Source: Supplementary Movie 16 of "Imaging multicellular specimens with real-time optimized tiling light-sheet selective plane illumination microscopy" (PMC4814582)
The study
The authors build a light-sheet microscope that tiles a small, thin light sheet across the field of view and can change the sheet in under a millisecond, and test it on live C. elegans and zebrafish embryos.

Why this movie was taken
It is a further example of imaging that alternates between two modes. The caption says it shows two mesodermal cells in the tailbud of a live zebrafish embryo, about 15 h post-fertilisation, at 20 °C. An injected ntla-promoter plasmid, inherited mosaically, drives membrane-localised Cherry, so only scattered cells are labelled. Frames are 3D volume renderings in an orange colour map. The fast mode (about 750 nm axial resolution) takes a stack about every 9 s; the slow mode (about 450 nm axial) one about every minute, so sharpness may vary between stacks. Two renderings appear on black; the caption does not say whether they are two views of the same cells. Stack number and time (0 to 1800 s) are printed. No scale bar is given.

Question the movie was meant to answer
What do the shape, surface and position of these cells do over time inside the embryo?

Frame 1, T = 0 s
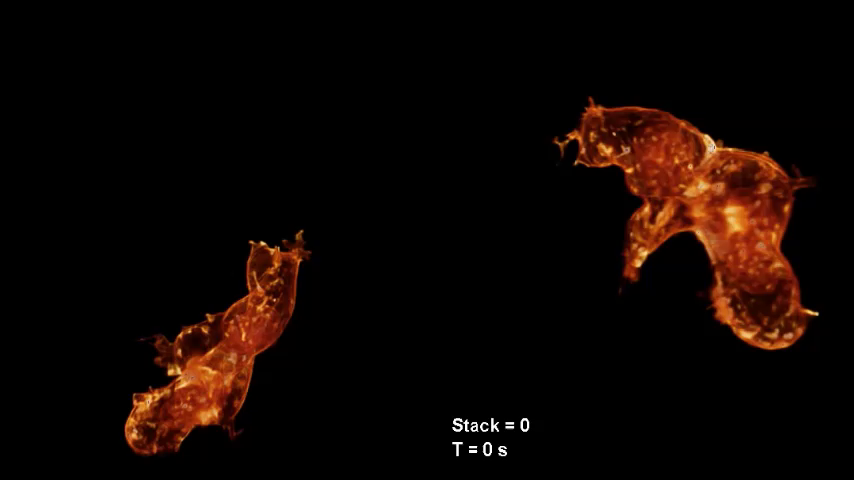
These are mesodermal cells in the zebrafish tailbud, the progenitor region that adds tissue to the lengthening body axis. The ntla promoter (Brachyury/tbxta) marks them as mesodermal progenitors or their recent descendants, including notochord. In other work, such cells loosen their contacts, move and exchange neighbours before joining presomitic mesoderm or notochord, using actin-driven protrusions and, in some cases, pressure-driven blebs. Membrane Cherry reports the cell surface and the membrane that traffics inside. Because inheritance is mosaic, the apparently empty space around the cells is probably packed with unlabelled neighbours and matrix, which they must push against or grip. The movie tests how quickly their surface and shape change, and whether that moves the cells.

At the start, neither labelled body is a simple sphere or epithelial block. Each is elongated and lobed, with several extensions, as expected of motile or crowded mesenchymal cells. Fine, branched, filopodium-like processes crown some ends, while another end is broad, smooth and rounded; a tapering arm leaves the larger body. Its bright constriction may be a contact between two cells or folded membrane. Internal bright spots are probably endosomes or surface ruffles. One frame cannot show which protrusions are advancing or retracting.

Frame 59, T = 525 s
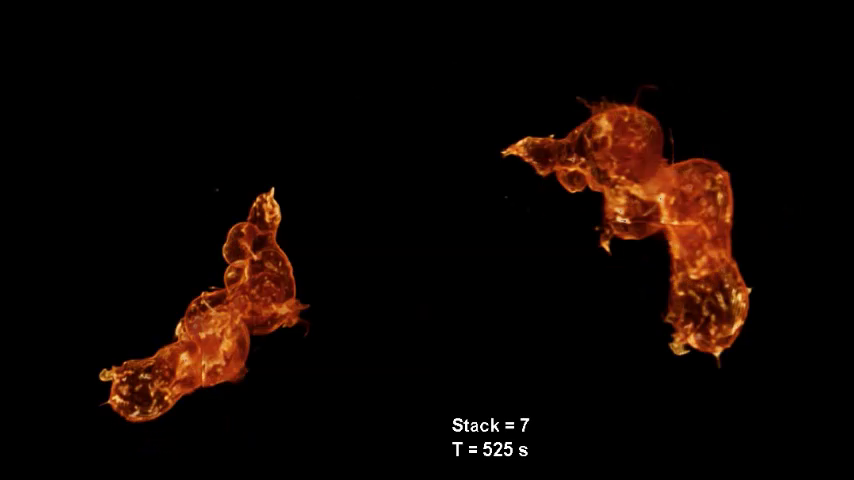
The cells keep remodelling their ends while their thicker trunks persist, so they are exploring their surroundings. In the larger body, the tapering arm empties first: by 225 s it has thinned to a thread, which looks beaded at 375 s and is a short stub beside a rounded lobe by 525 s. This suggests cortical contraction pulled its contents back while the tip stayed attached, leaving something like a retraction fibre. The free end of the same lobe flares into a spiked fan around 300 s, then tapers to a point.

The smaller body withdraws its side branch over the same stacks, by about 150–225 s. Its filopodia-bearing end carries round swellings at 225 s, becomes a smooth dome at 300–375 s, then carries several round bulges by 450–525 s. These resemble blebs, where pressure pushes out membrane weakly held by cortex, but actin was not imaged. The matched timing suggests the two bodies may be one cell pair seen from two directions.

From about 225 s the whole group also shifts steadily in each rendering while the viewpoint is fixed. The movement is real, but embryo growth or drift could cause it. The larger body's waist persists, favouring a stable contact over a passing fold.

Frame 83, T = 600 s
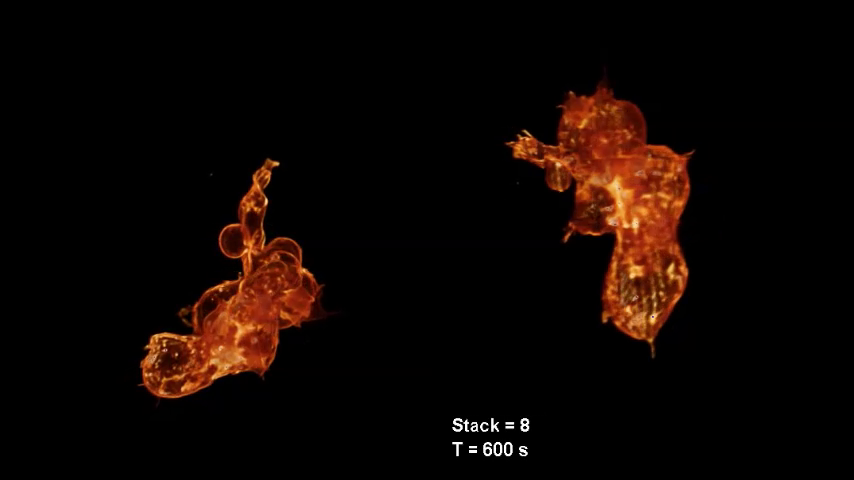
The cells are drawing cytoplasm out of one protrusion and reshaping its membrane while the trunk keeps its form. Between the 525 s and 600 s stacks, the pointed process narrows to a stalk, probably through cortical contraction. A rounded bulge beside it, broadly attached before, now hangs by a narrow neck. That suits a bleb on a collapsing arm, though membrane left behind by retraction could look alike. The larger body's arm tip splays into several filopodium-like fingers, so it is still probing or gripping as its shaft thins. A ruffled, spiky patch also enlarges on the adjoining lobe, while the far end keeps its trailing thread and shows lengthwise ridges that may be membrane folds or a rendering effect.

The steady shift of the whole group continues into the 600 s stack before the view begins to turn, so it is movement of the specimen and not of the camera. Matching stalk-and-bulge changes also suggest that the two renderings show the same cell pair, whose bright junction persists.

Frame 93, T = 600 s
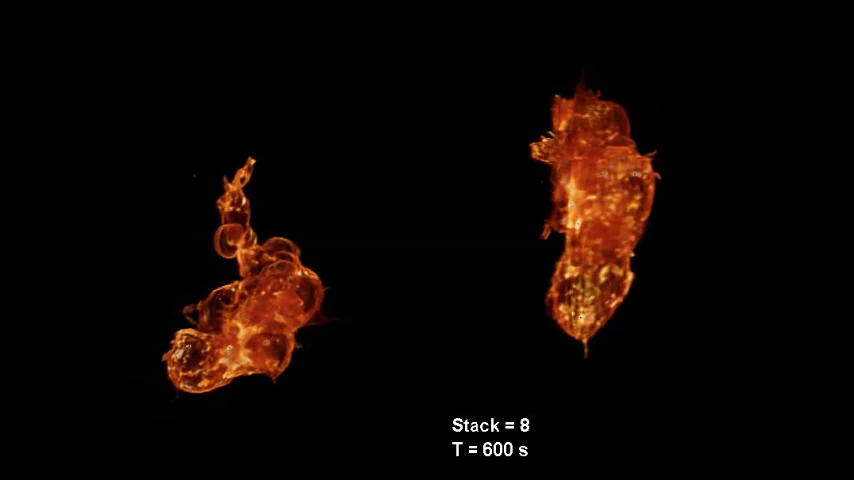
The cells did not change over this interval: the clock stays at 600 s, so this is one stack seen from a turning viewpoint. The arm that seems to shorten against the larger trunk is only foreshortened, not retracting, and its finger-like tip persists.

Turning does show how the cells are built. The arm reaches out of the plane of the trunk, and fine side twigs become visible along it, so it may probe or grip neighbours in several directions. The rounded bulge moves across the stalk and begins to overlap it, which hides the narrow neck without changing it. The membrane-bright junction now lies between rounded lobes with dim interiors, as expected if two membranes are pressed together. That fits a contact between the two cells, though a deep fold in one remains possible.

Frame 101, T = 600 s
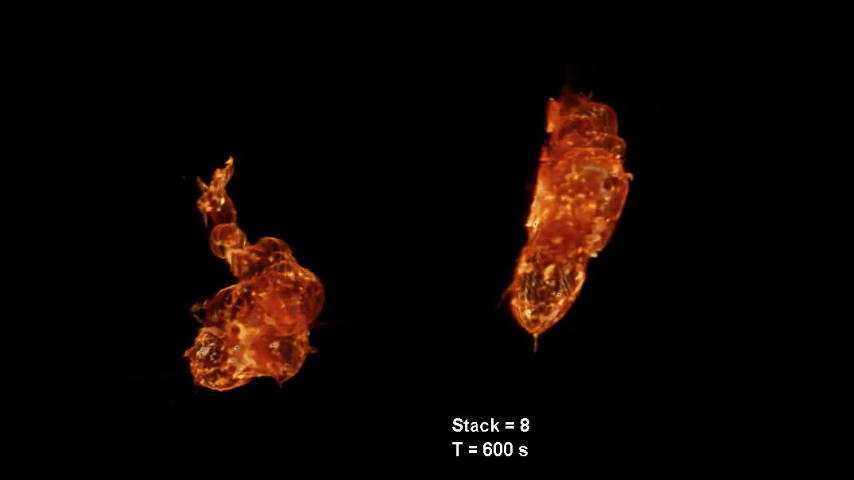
The cells again show no change in time: the clock still reads 600 s, so the twigged arm of the larger body has not retracted but has only passed in front of or behind the trunk as the view turns.

The larger body keeps a single trailing thread on its narrow end through this part of the turn, so the thread is a real process, probably a tether, retraction fibre or filopodium. Fine parallel ridges still run along that end. They could be membrane pleated by pulling or shrinkage, but regular stripes are also what the spacing of the optical planes would leave in a rendering, and one angle cannot decide. The smaller body's bulge now overlies the stalk, so its neck is hidden, while its margin remains rounded. A fork of twigs remains on the arm beyond it, as expected of a shaft that still carries filopodia after much of its content has been withdrawn.

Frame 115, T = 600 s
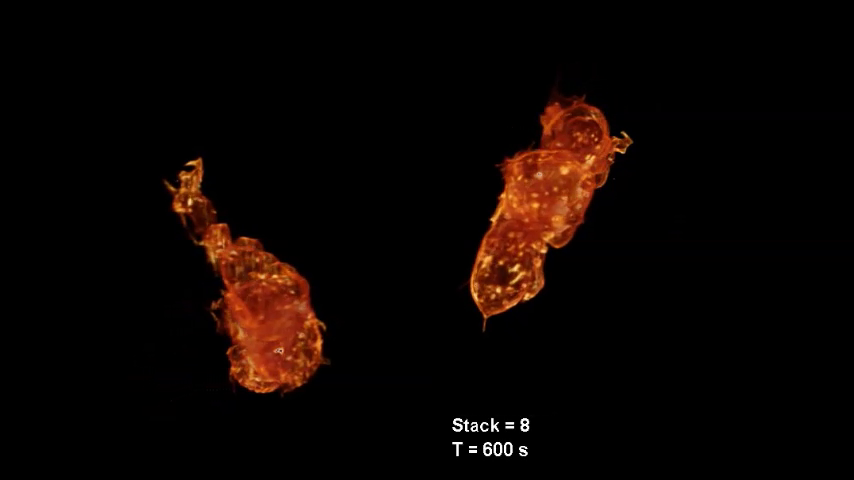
The cells again have no time in which to act: the clock holds at 600 s while the view turns, so the twigged arm emerging beside the larger body's upper lobe is the one hidden earlier, not a new protrusion. It extends from the far side of the trunk, with a rounded fold near its base.

From this angle the larger body is a chain of three swellings separated by waists, which could be lobes of one constricted cell or cells in contact. Discrete bright spots are scattered across the trunk and end lobe, and the lobe's middle is dim. This suits membrane-bound Cherry on the surface and probably on endosomes, with little in the cytoplasm. The terminal thread persists.

The end lobe's lengthwise ridges fade at this angle, while similar stripes now cross the smaller body's bulge and the base of its arm and square off the bulge's outline. Stripes that come and go with viewpoint on unrelated surfaces are more likely spacing between optical planes than membrane pleated by tension.

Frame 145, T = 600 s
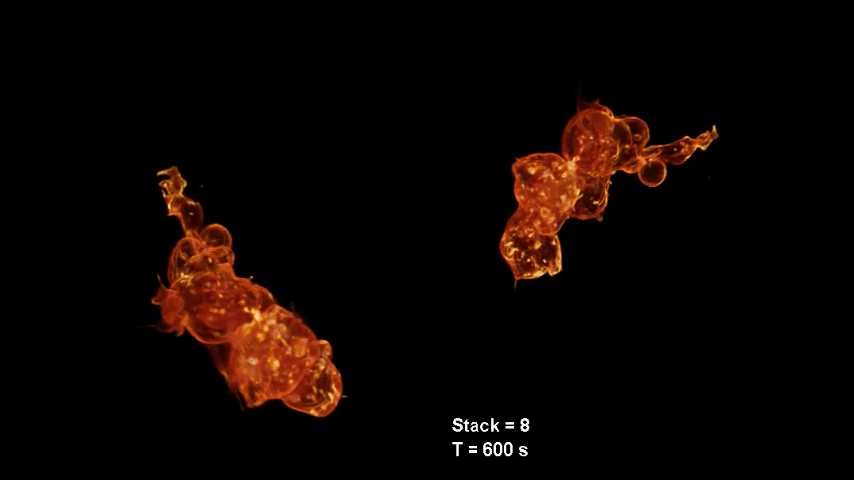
The cells are again held at 600 s while the view turns, so none of the emerging lobes is new growth. From this side, both renderings show the same sequence: a finger-tipped arm, a cluster of rounded bulges at its base, a dim-centred lobe with a spiky patch, a bright junction, then a more speckled lobe and an end lobe. They are therefore very probably one cell pair seen from two directions.

The arm-bearing cell appears to have two kinds of protrusion at once. Filopodium-like fingers occupy the arm tip and side patch, while smooth, thin-walled, dim-centred bulges crowd the arm's base. One of them is a round sphere joined to the stalk by a narrow neck. That suits blebs formed where pressure separates membrane from a weak cortex, perhaps as the arm contracts, though actin remains unseen. The bright junction separates lobes that differ in internal spots, probably endosomes, strengthening the case for two cells in contact.

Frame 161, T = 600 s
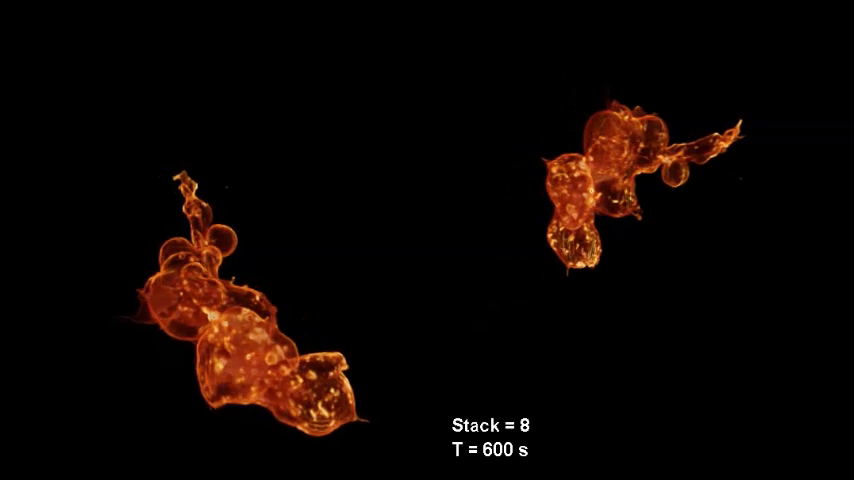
The cells have no time to act here either: the clock stays at 600 s and only the viewpoint turns, so the waist opening between the speckled lobe and the end lobe is not a new constriction. If the bright junction is the border between the two cells, the cell without the arm is itself two-lobed. Unlabelled neighbours may be squeezing it, or its own cortex may be contracting at the waist; early division is possible, but nothing shows a furrow closing.

The speckled lobe contains a small ring with a dimmer centre that survives the turn, as expected of a large endosome or macropinosome outlined by membrane Cherry, though a surface ruffle could look similar. In the arm-bearing cell, smooth, thin-walled bulges flank the arm's base, which still favours blebs, and a lower lobe ends in a stubby protrusion. The armless cell's end lobe is broad and blunt from this side, with its thread leaving one corner.

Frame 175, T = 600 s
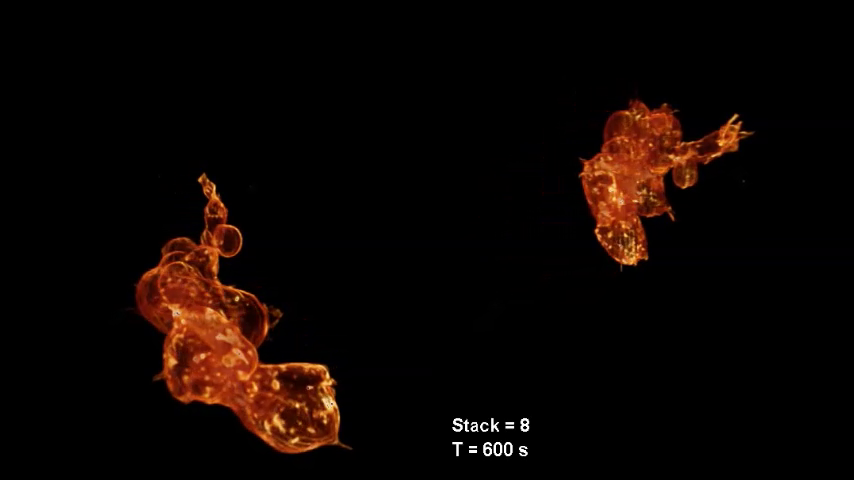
The cells again have no time to act, since the clock stays at 600 s and only the viewpoint turns; the apparent crowding of the lobes in one rendering is overlap, not contraction or compaction.

The new angle shows the arm tip dividing into several stiff, diverging fingers, as expected of filopodia, which would let the arm sample or grip unlabelled neighbours over a wide angle. The armless cell is not entirely smooth either: its speckled lobe carries a small spike at one corner, so, with the end-lobe thread, it has fine contacts or retraction remnants at two sites. In the other rendering the bulge beside the arm remains a thin-walled, dim-centred sphere on the stalk, still consistent with a bleb.

Parallel stripes are back on the end lobe and also cross the bulge in this view, half a turn after they first appeared, which again points to depth sampling and not to pleated membrane.

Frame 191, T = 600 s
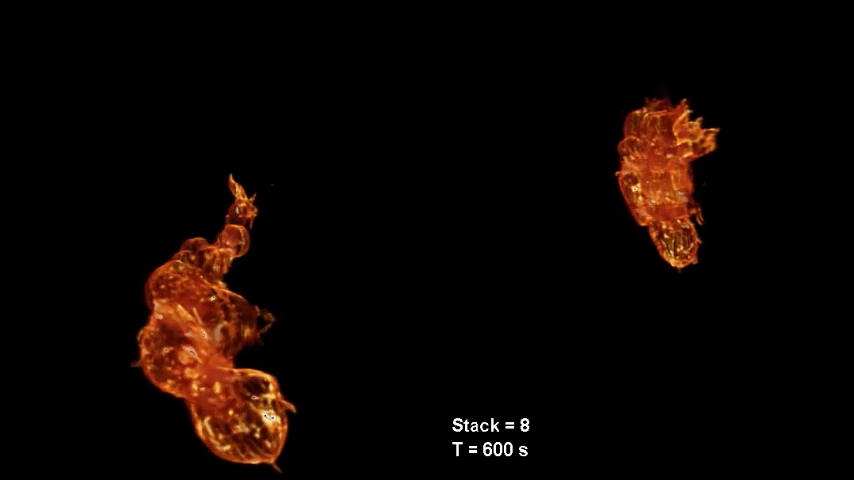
The cells have had no time to act, since the clock is still at 600 s and only the viewpoint turns; the arm of the cell with finger-like processes is foreshortened, not retracting, and its bulge is passing in front of or behind the stalk rather than being reabsorbed.

The arm's fingers stay splayed as its shaft turns toward or away from the viewer. They therefore probably diverge in three dimensions, as a crown of filopodia would, rather than lying along the edge of a flat lamella. That would let one arm touch unlabelled neighbours on several sides. The armless cell's end lobe shows a short side spike as well as its thread, so this cell has fine processes at three or more sites; one stack cannot show whether they are probing or are retraction remnants. The end lobe narrows toward its thread from this side, so it is probably asymmetric, broad in one plane and tapered in another.

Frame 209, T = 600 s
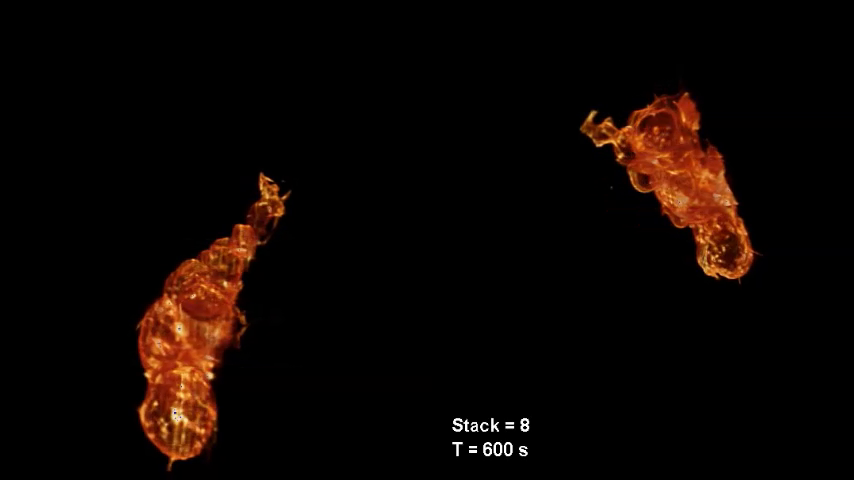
The cells again have no time to act: the clock stays at 600 s, and the arm that disappears against the trunk and re-emerges on its other side in one rendering is only swung around by the turning view, not retracted and regrown.

The turn opens a view into the arm-bearing cell. Its main lobe shows a smooth, dim oval below the arm's base, and the other rendering shows a rounded, dim-centred region beside the arm, edged by brighter membrane with a few spots inside. This suits an interior that excludes membrane Cherry, probably cytoplasm and perhaps the nucleus, although without a nuclear marker a concave surface could look similar. The armless cell's waist now carries bright patches on both sides, as folded or closely apposed membrane would, so a second cell-cell border there cannot be excluded.

The bulge beside the arm looks boxy in the rendering where stripes cross it, and its rounder outline from other sides is the better guide to its form.

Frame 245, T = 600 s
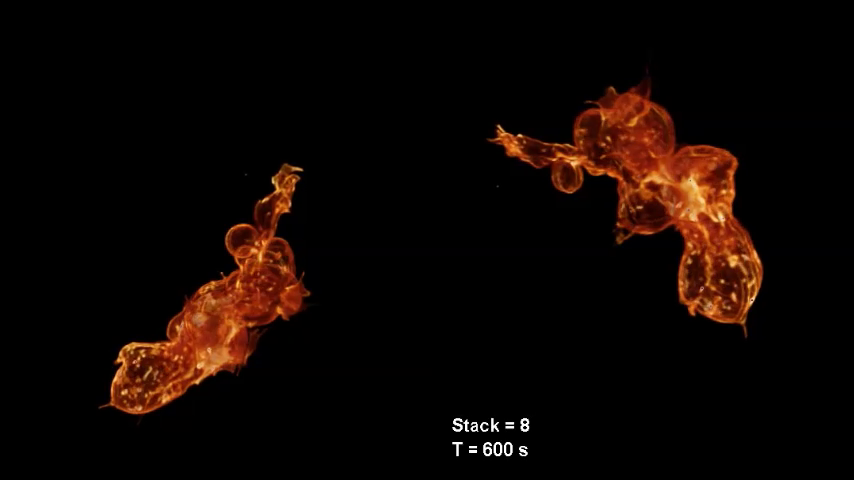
The cells again have no time to act: the clock stays at 600 s, so the bulge swinging out beside the arm is not newly inflated. This viewpoint does show it well in one rendering, as a thin-walled, dim-centred sphere joined to the stalk by a narrow neck, with a second, broader dome at the arm's base; in the other rendering it is a smaller oval hanging from the shaft. The membrane probably encloses cytoplasm there, as in a bleb whose neck has tightened, although a rounded remnant of the collapsing arm remains possible.

The arm-bearing cell keeps its spiky patch on the side away from the bulge, so smooth and spiked membrane occupy separate regions, suggesting local differences in cortex. The armless cell's end lobe has many scattered bright spots, probably endosomes, and its stripes have faded in one rendering but line one flank in the other.

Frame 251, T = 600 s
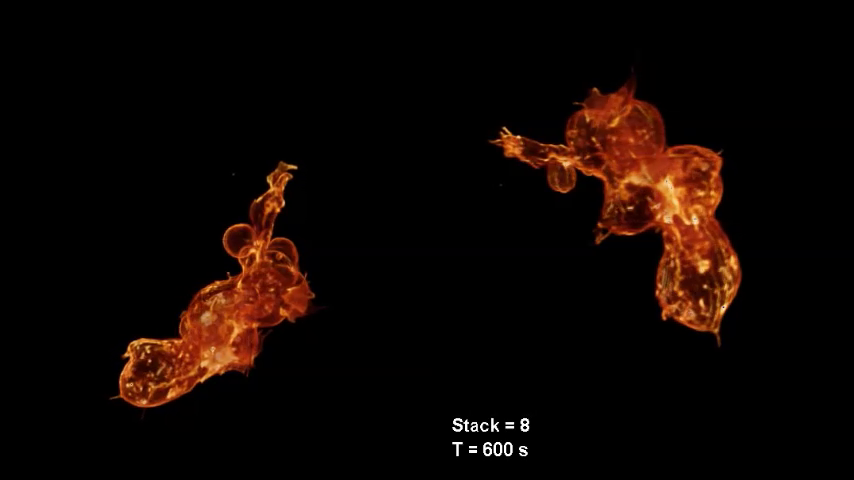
The cells again have no time to act: the clock stays at 600 s, so the bulge narrowing beside the arm in one rendering is not deflating. In the other rendering it remains round, facing a second thin-walled dome across the stalk. Two smooth swellings at the base of one thinning arm would fit local blebbing during contraction, though a single stack cannot show either one inflating.

The arm-bearing cell's lower lobe ends in a small forked process, so this cell has fine extensions away from both its arm and its spiky patch. The bright junction looks like a broad patch rather than a thin line, as expected of an extended contact surface between two cells, although folded membrane would look similar.

Fine parallel stripes return on both the end lobe and the bulge as the angle changes, further favouring a depth-sampling effect over pleating. One irregular bright seam along the end lobe persists and may be a real fold.

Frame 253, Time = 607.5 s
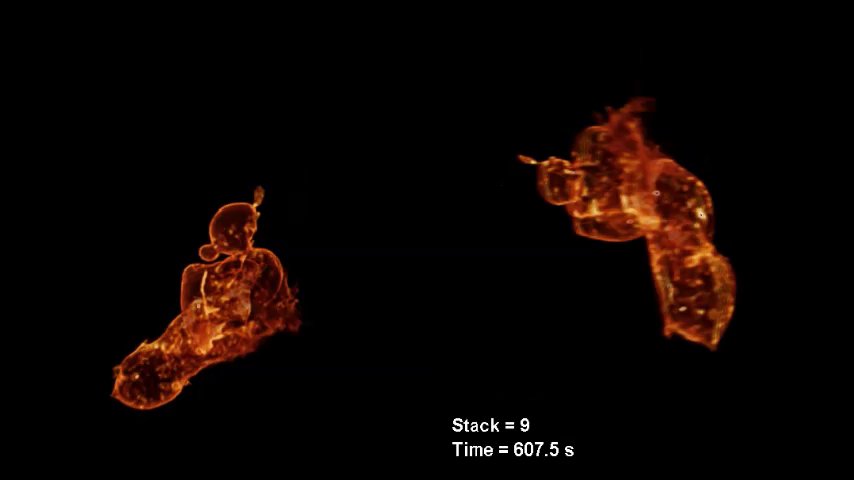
The arm-bearing cell has collapsed most of its fingered arm and now carries a large, smooth bulge beside what is left. In both renderings only a thin tip stalk extends beyond this dim-centred swelling, and in one a smaller bleb-like bud hangs from its side. Probably the shaft retracted and pressure pushed its contents into a region where membrane is weakly held by cortex. The bulge lies on the same side of the stalk as the earlier sphere, so that sphere probably enlarged, perhaps merging with the shaft; with no intermediate stack, this is a guess.

The same cell's lower lobe is now a smooth, broad pocket without its forked process, so blebbing may be spreading around the trunk, while the spiky patch persists. The armless cell keeps its end lobe, though its thread has shortened or become undetectable. The pair lies close to where it was before the view turned.

The clock advances only 7.5 s, but this is apparently the switch from slow to fast stacks. Slow stacks are 75 s apart, so if times mark stack starts the real gap could be about that long. Coarser depth resolution may hide fine filopodia, but would not create so large a swelling.

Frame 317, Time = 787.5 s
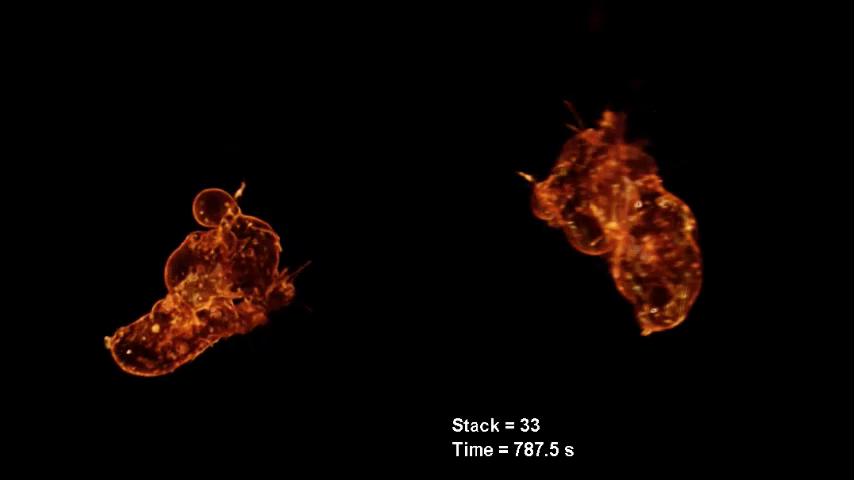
The arm-bearing cell shrinks its large bulge, partly refills it, and pulls in the rest of the arm. The bulge stays broad at 615 s, is pear-shaped by 645 s and smallest at about 652.5 s, roughly half its former width. It is a clean sphere again by 667.5 s and grows modestly to 787.5 s while the stalk beside it shortens. Loss and partial regrowth within a minute suit a bleb recaptured by contractile cortex and refilled by pressure, more than a passive remnant. A bud also comes and goes on the lower pocket before that pocket rounds up against the trunk by about 690 s.

The armless cell loses its waist between 697.5 and 727.5 s, becoming one smooth cylinder, probably as local contraction or a neighbour's squeeze relaxes. A bright spike stands on its end lobe from about 667.5 s and is nearly gone by 727.5 s. A long process appears on its partner's spiky patch at about 712.5 s and is short by 780 s. Both behave as filopodia lasting about a minute.

Both cells become more compact while the pair drifts together. Correction: the waist was neither a second cell border nor a division furrow, since it opened.

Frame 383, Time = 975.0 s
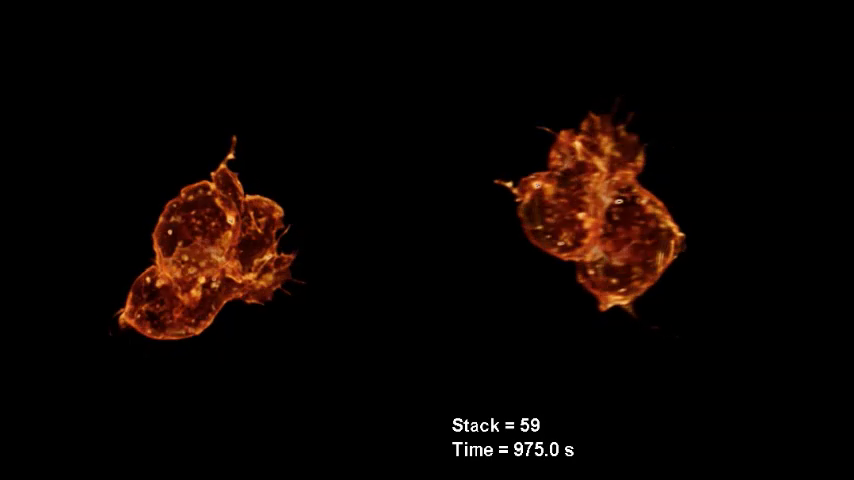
The arm-bearing cell finishes taking back its bulge, and both cells round up. The bulge opens broadly into the trunk from about 810–825 s, narrows again by 855 s, and is a small bud at the stalk's base by 877.5 s. By 975 s only a slender fold remains there. The broad opening shows that its contents can pass back into the cell, and the main lobe beneath fills out into a large, smooth dome as the bulge shrinks. That suits bleb retraction, probably by a recontracting cortex, but it is slow: in other cells a bleb usually retracts in one to two minutes (PMC4632591). The tip thread meanwhile lengthens and looks beaded, perhaps because its end stays anchored as the body withdraws.

The armless cell shortens and widens from a cylinder to a rounded body in both renderings, so tilt alone is less likely. It keeps a changing tuft at its far end from 825 s, probably an attachment or retraction fibres. The spiky patch becomes a distinct lobe, still bearing filopodia. The bright junction persists between the domed lobes, so contact outlasts the rounding. Mitotic rounding is possible but unsupported.

